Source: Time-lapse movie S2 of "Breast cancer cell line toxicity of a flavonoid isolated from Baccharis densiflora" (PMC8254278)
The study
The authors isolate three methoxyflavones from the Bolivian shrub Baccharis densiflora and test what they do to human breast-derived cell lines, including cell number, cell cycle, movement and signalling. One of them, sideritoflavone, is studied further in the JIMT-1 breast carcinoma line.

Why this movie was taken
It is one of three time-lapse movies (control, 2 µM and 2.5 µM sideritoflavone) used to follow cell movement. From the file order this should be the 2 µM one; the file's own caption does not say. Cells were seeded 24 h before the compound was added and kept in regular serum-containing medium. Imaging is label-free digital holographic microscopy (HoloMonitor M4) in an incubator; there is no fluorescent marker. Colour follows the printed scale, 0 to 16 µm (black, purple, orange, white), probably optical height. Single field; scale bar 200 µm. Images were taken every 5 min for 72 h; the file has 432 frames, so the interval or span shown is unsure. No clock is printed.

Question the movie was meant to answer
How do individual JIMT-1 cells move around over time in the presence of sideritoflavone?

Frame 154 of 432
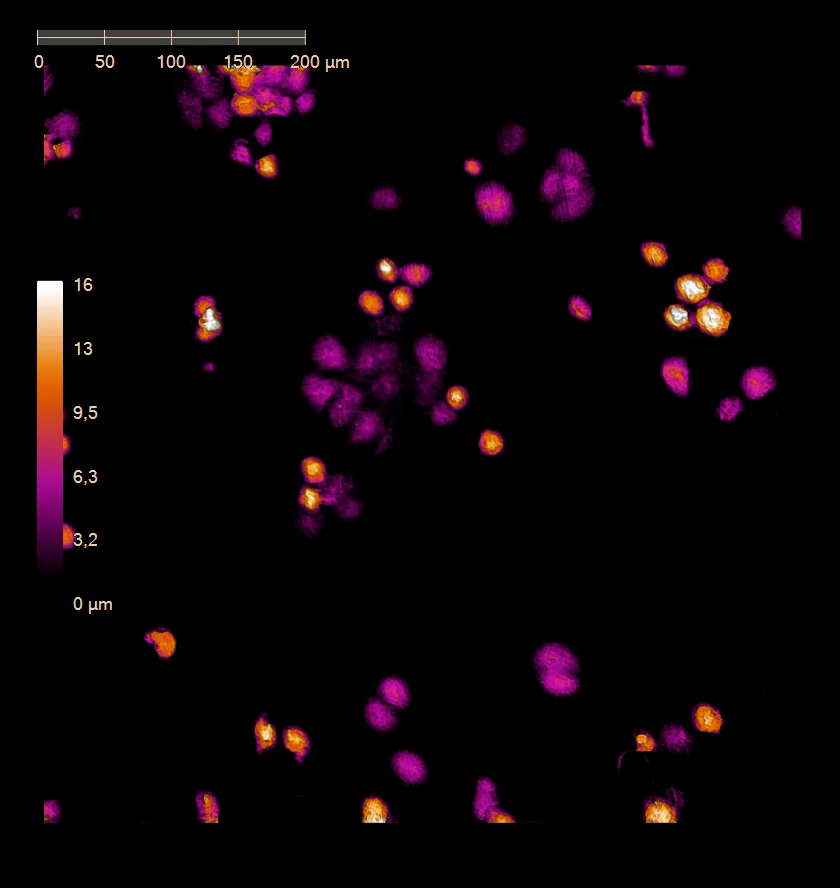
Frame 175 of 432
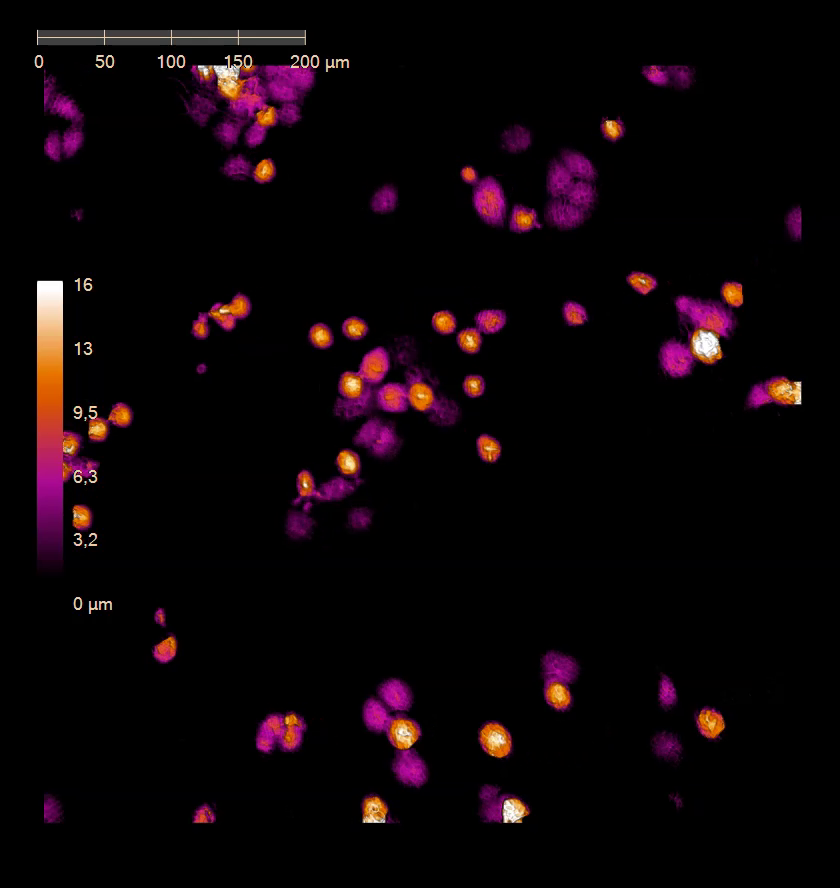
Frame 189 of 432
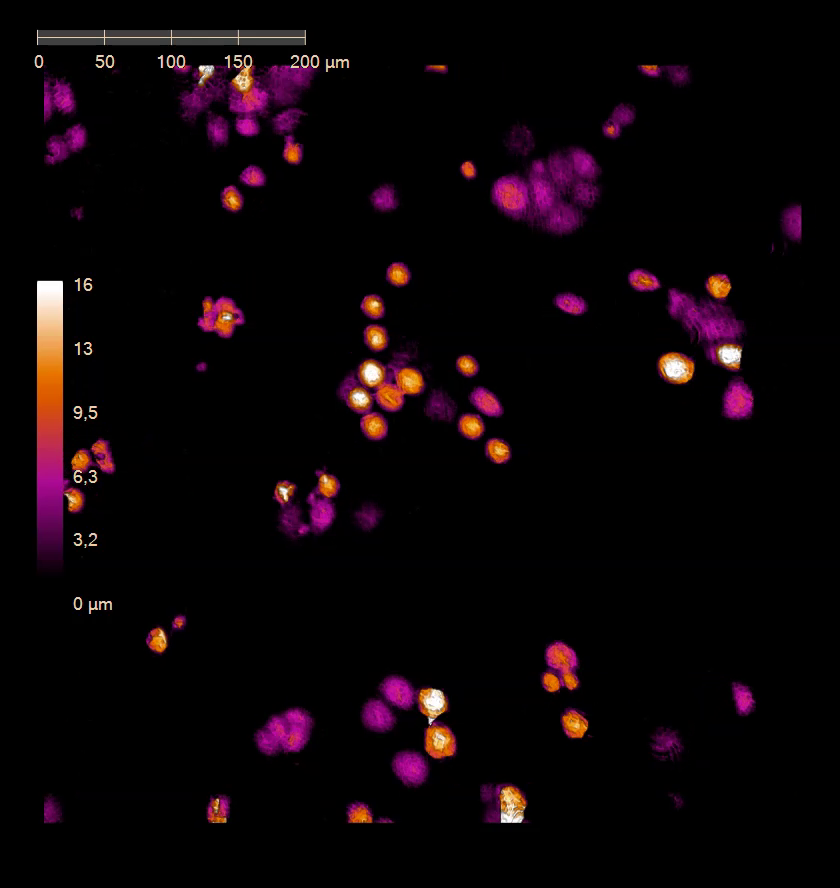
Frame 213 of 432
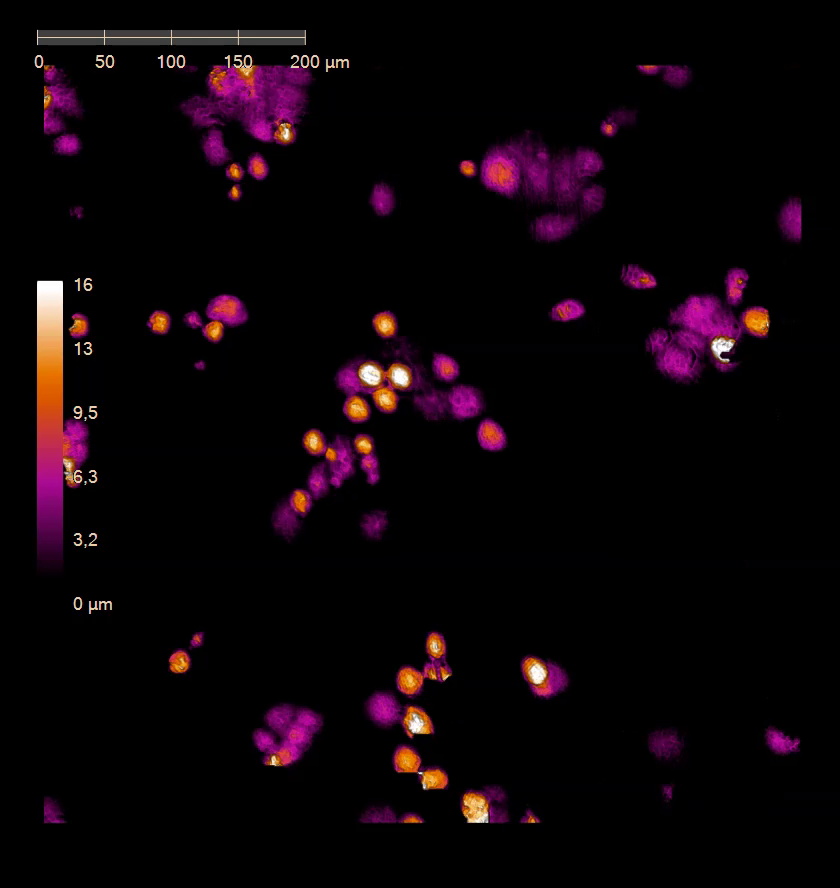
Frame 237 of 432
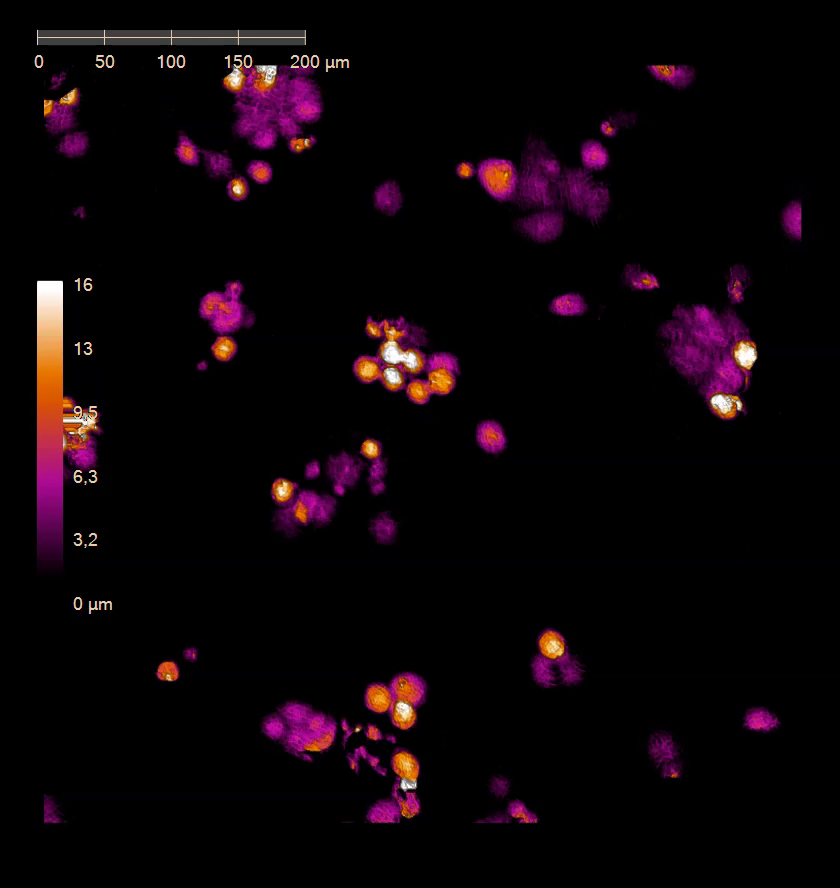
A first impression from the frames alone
Tall cells repeatedly flatten into a rosette of touching, similar-sized lobes. Seen: at three separate sites a tall cell or pair is followed by one joined flat patch with about three to six rounded lobes that stay together for tens of frames. Ordinary daughters, such as those born near 71 or 294, become two distinct cells. Established: slippage or multipolar exit can leave multinucleate or multilobed cells, and nuclei add phase thickness. Inference: some lobes may be nuclei in shared cytoplasm, so counting them as cells would overstate productive division. Against a fully shared cytoplasm, a separate oval body lies beside the lower-right fan by 431.

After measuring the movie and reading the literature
Lobed rosettes look like touching daughter cells
Flat flower-like patches in drug-treated breast cancer cells look like one many-lobed cell, but tracing back shows several cells dividing side by side, and the same patch forms and splits into separate cells in the film that should be the untreated control.

No stain marks membranes or DNA in these films, so whether each lobe has its own border cannot be tested. What can be tested is where the lobes come from and where they go.

The patches are real at 3 of 3 sites, and a simple lobe counter flags them in 157 of 162 frames and never in 81 frames of two separate round cells. At 0 of 3 sites do they come from a single tall cell. At upper right two touching cells round up. One splits at 113-115 and its daughters flatten beneath the other; the second shows two bodies at 140-144. That makes four lobes; a neighbouring group then joins. At lower right two of three touching cells round up at different times, and four bodies plus the flat neighbour make five lobes. At lower left two long-rounded cells leave the round state untidily and about four bodies are seen.

Only 4 of 13 lobes were seen to come fully away, one in the last frames. In the film taken as control, two cells make a four-lobed patch that looks the same, and 4 of 4 lobes become separate cells. Such patches are not enriched by treatment: 3.24 per 100 lobes in control, 1.81 and 1.77 treated; 2.56, 1.64 and 2.26 at similar cell density. The first sixth of the film is an exception, with 2 µM above control. There is one film per dose.

Two results cut against a simple reading. Displayed volume at lower right swings by about 40%, so it decides nothing. And one control cell splits into three bodies, then closes into one, so separate bodies do not prove completed division. Yet that cell spread as a smooth oval without lobes, so in the one failed division seen, lobes did not result.

The likeliest account is groups of touching cells, mostly daughters: about 0.9 and 0.85 at the right-hand sites, 0.65 at lower left, where a multinucleate cell remains possible. The first reader's inference that lobes are nuclei in shared cytoplasm is not supported.

Cells do stay tall for longer in treated films: 62/316, 49/258 and 16/246 tracks of at least 30 frames. The 2.5 µM film started with more tall cells. Slowed mitosis is an untested reading; it fits the paper's G2 rise, while its cyclin B1 rise is not starred. Nothing about the rosettes is new.

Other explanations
1. Slippage, multipolar exit or failed cytokinesis leaving one multinucleate lobed cell. For: long rounding, untidy lower-left exit, re-merging of three bodies in the control. Against: separate bodies come before flattening, lobes leave, and the control cell that failed to divide spread as a smooth oval (n = 1). Likelihood about 0.15 for at least some lobes, highest at lower left (0.3).
2. Fusion of neighbours. For: continuous-looking patches; re-merging is possible. Against: lobes leave again, and patch members round up at different times. Likelihood 0.03.
3. Phase-unwrapping or fringe artefact. For: stripes and cut-off areas in some frames (main 164, 240; control 280). Against: the lobes persist in 157 of 162 frames tested. Likelihood 0.02. Missing borders may still be a resolution limit.

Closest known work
Nearest opened: PMC8254278 (source, passages and figures): same cells, compound and films; reports fewer cells and G2 accumulation; no rosettes or rounding times.
PMC4160194 (passages opened): digital holography in L929 cells; mean phase volume rises with G2/M arrest. Same kind of signal, population averages, no clusters of daughters.
PMC2363136 (passages opened): flavone acetic acid gives a colcemid-like mitotic block in mammary carcinoma cells with only a small rise in hexaploidy. Bears on long rounding; different compound.
PMC6721694 (search opening only): heat-stressed MCF-7 and MGC-803 cells form polyploid cells and divide multipolarly.
What is left as new: nothing about the rosettes. The longer rounding is an unreported measurement in one film per dose, within the known G2/M effect.

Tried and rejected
One tall cell to many lobes: 0 of 3 sites. Treatment-specific rosettes: not supported. Volume as a test: abandoned because lower right swings about 40%. My earlier claims that lobes generally come apart and that rosette rate is never higher in treated films were too wide and are narrowed. A second control region chosen to trace gave no clean rosette but led to the failed three-way division. A script failed for a missing library. The tracker uses one 9 µm threshold and nearest-neighbour linking; control has a 0-23 µm scale and more cells. Searches for this flavone, or related methoxyflavones, with mitotic arrest gave no direct match.

